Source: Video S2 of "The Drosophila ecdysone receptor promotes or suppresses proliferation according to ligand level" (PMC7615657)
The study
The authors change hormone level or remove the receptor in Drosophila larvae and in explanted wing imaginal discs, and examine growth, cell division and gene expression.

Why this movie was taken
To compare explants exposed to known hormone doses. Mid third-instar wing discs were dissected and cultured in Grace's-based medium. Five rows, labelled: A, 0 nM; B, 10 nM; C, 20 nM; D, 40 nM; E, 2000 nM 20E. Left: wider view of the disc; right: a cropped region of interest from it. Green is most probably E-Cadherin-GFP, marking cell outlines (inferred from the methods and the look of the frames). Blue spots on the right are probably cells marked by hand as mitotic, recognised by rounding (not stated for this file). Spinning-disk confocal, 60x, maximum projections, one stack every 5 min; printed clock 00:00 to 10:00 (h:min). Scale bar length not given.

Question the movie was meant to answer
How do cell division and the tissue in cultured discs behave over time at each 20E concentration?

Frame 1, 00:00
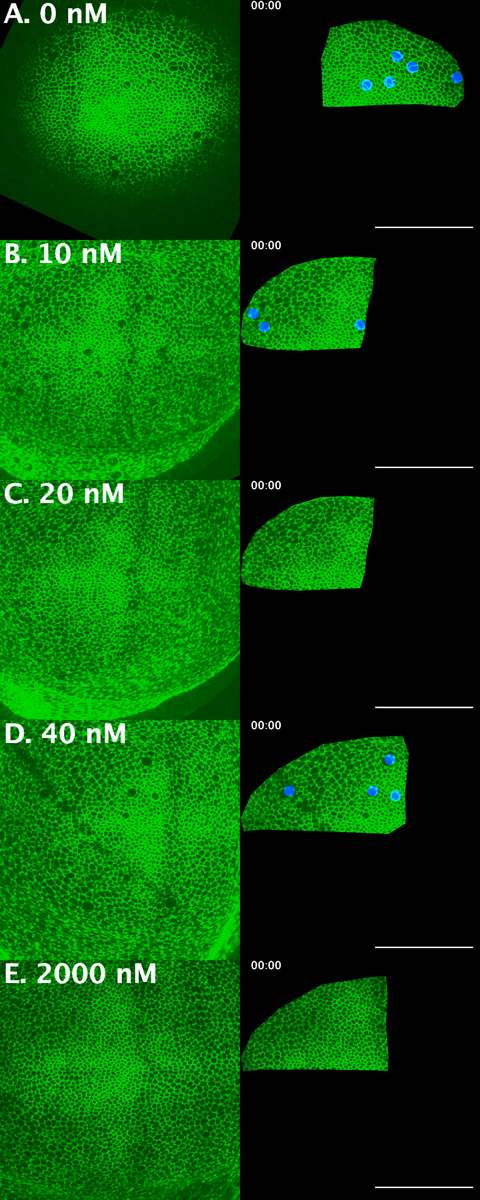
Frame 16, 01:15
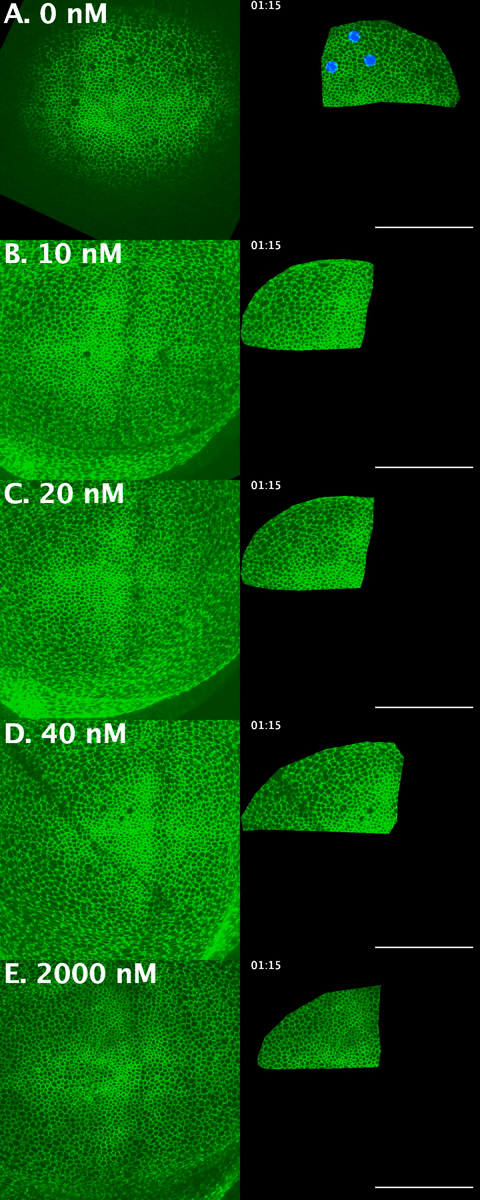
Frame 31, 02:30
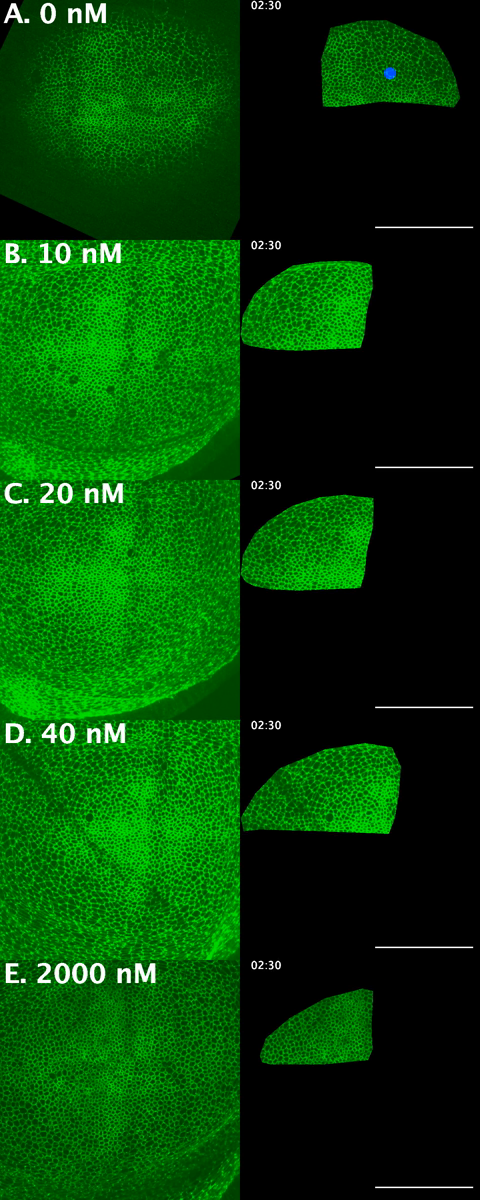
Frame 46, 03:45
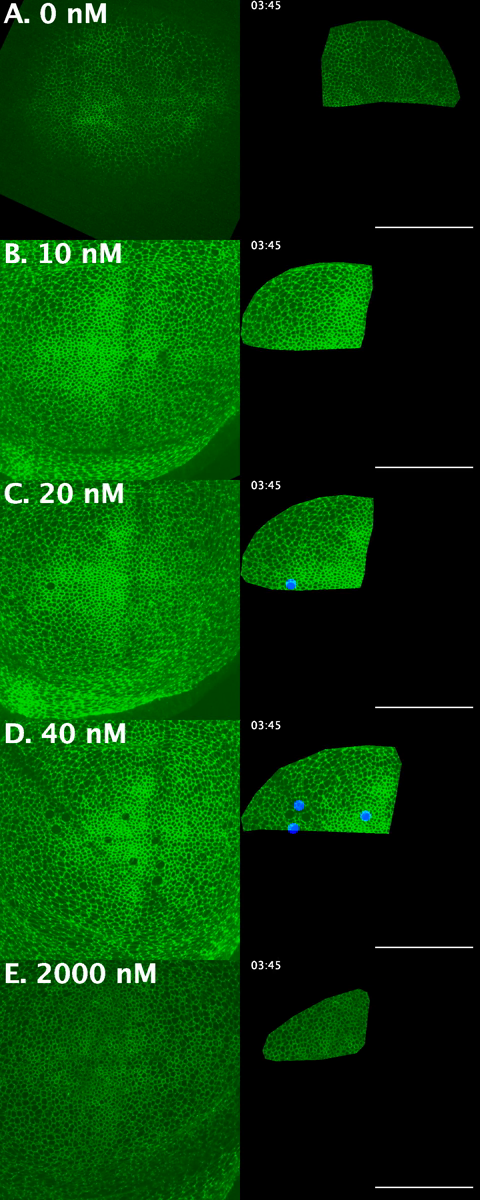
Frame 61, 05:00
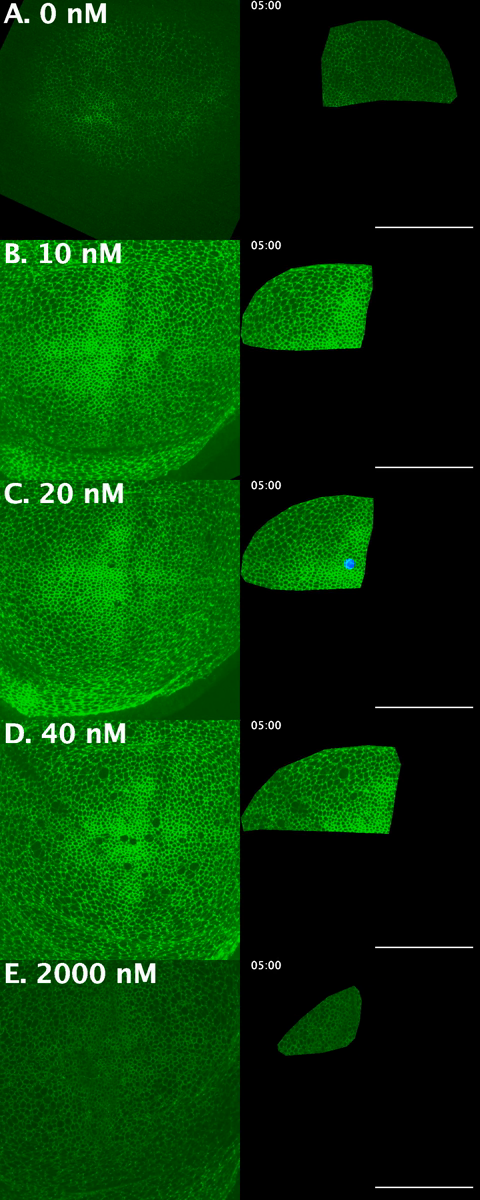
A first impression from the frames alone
Among the low doses, early division runs opposite to the hormone dose. By 02:30 the marks total about 27 at 0 nM, 17 at 10 nM, 9 at 20 nM and 35 at 40 nM. After 02:30 the order is reversed and graded: about 1, 15, 64 and 106. Ten-hour totals hide this switch. One guess is that cells first finish divisions set up in the larva, and hormone then controls new entry. A second guess is that low hormone briefly delays mitosis before supporting it. Disc age or handling could also produce the early order.

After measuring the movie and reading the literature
Early reversed dose order is probably disc-to-disc chance
In this film the one fly wing disc given no hormone divides more in the first 2.5 hours than the discs given 10 or 20 nM, but the 40 nM disc divides most and the paper's replicate averages start together, so the backwards early order is most likely a difference between individual discs.

The test that matters, early counts in replicate discs, is in the paper and came out against the dose claim in one experiment; a second gives a partial hint for it. Per-disc data, ages and handling times are unavailable, so the cause of the differences is untested.

The reader's counts are sound. Up to 02:30 the marks number 27, 17, 9 and about 35 at 0, 10, 20 and 40 nM, and afterwards 1, 15, 64 and 106. But this is one disc per dose, and an inverse order fits only three of the four: 40 nM divides most. Neighbouring steps are within counting error (p=0.17 each); 0 against 20 nM is not (p=0.004), a comparison of two discs.

Counting rounded cells without the marks, over most of each disc view, gives 45, 46, 25 and 60 early events. Thus 0 and 10 nM are alike (p=1.0), while the 20 nM disc is quieter (p=0.02), and is so from the first half hour. Inside the tracked quadrant alone the same method keeps the reader's order (19, 13, 10), though not significantly; outside it, 10 nM exceeds 0 nM. Areas match in these three rows. The 0 nM row fades badly later, so its late silence rests more on the paper's replicates.

Figure 3A, with 3, 6, 7 and 8 discs, starts all doses at about 7 to 8 divisions with overlapping errors. The 0, 10 and 20 nM groups fall together to about 3.4 at 1 h, and the hormone-free group is lowest by 2 h. Eye-read totals to 2 h are 7.6, 8.2 and 7.8. This meets the reader's own refutation condition. Against it, Figure 3B, a separate cohort of four discs each, starts near 17 without hormone and 5.5 at 20 nM, about 2.4 standard errors apart, meeting by 1 h. Receptor-null discs without hormone also start low there. Video S3's presumed hormone-free disc is not the most active early.

Best explanation (about 82%): differences between single discs, laid over a run-down common to 0-20 nM. The paper states arrest within 2.5 h without hormone, and an earlier culture study, which I opened, saw mitoses fall fast with slowing throughout interphase. That divisions were already committed in the larva is inferred. A short hormone-imposed delay keeps about 8%; the hormone reporter takes about 2.5 h to peak at 20 nM, which fits poorly with a disc already quiet at the first frames. Matched disc pairs, filmed at a fixed delay, would decide.

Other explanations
1. Low 20E briefly holds back mitosis, then supports it: about 0.08. For: the 0 v 20 nM discs here, and Fig. 3B's start. Against: Fig. 3A with 16 discs at 0-20 nM shows no early gap; 40 nM is not lowered; the 20 nM disc is low from the first frames, whereas the 20E reporter at 20 nM builds up over about 2.5 h (Fig. S2C-D), though pre-imaging exposure is unknown; EcR-null discs without added 20E also start low in Fig. 3B (about 7.6, wide error).
2. Larval divisions finish, then hormone controls new entry: plausible for the shared run-down (part of the best explanation), but predicts equal starts, not reversed ones. PMC4159298 found slowing throughout interphase in cultured discs, against "cells already in G2 finish on time". Cell-cycle phase was not imaged here.
3. Marking, focus, size or fading artefact: about 0.05. Most marks are recovered without the overlay; areas match in A-C; early contrast is adequate. Marker spots are larger in row A (about 115 v 92 px), perhaps a 1.1-fold enlargement, which would lower its count per displayed area.
4. Systematic disc age or handling difference tied to dose groups: about 0.05; untestable, as per-disc age and delay are not given.

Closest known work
PMC7615657 (source, opened): same assay with replicates; early counts alike at 0-20 nM in Fig. 3A, later counts dose-graded. PMC4159298 (opened), nearest independent paper: mitotic cells in explanted wing discs drop rapidly in standard medium; same run-down, no 20E dose series in passages read. PMC8602387 (abstract only): higher ecdysone dose lets discs grow larger in larvae. PMC5155522 (abstract only): ecdysone-induced G2 arrest at the larva-to-puparium transition. PMC2873286 (abstract only): ecdysone and insulin together drive Manduca wing disc growth in vitro. Left as new: nothing established; only the unexplained Fig. 3B starting gap.

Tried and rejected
A first dark-hole detector ringed few of the visibly rounded cells and was discarded. The second was checked against hand marks; its strict size cut misses many marks (36/60 at 20 nM), so the permissive cut is preferred. Fading in row A was rejected as a cause of the early excess. A three-disc Poisson test (chi-square 9.2, p=0.01) shows only that discs differ. Per-area density in Video S3 is limited by missing row labels. All Fig. 3 values are eye-read.

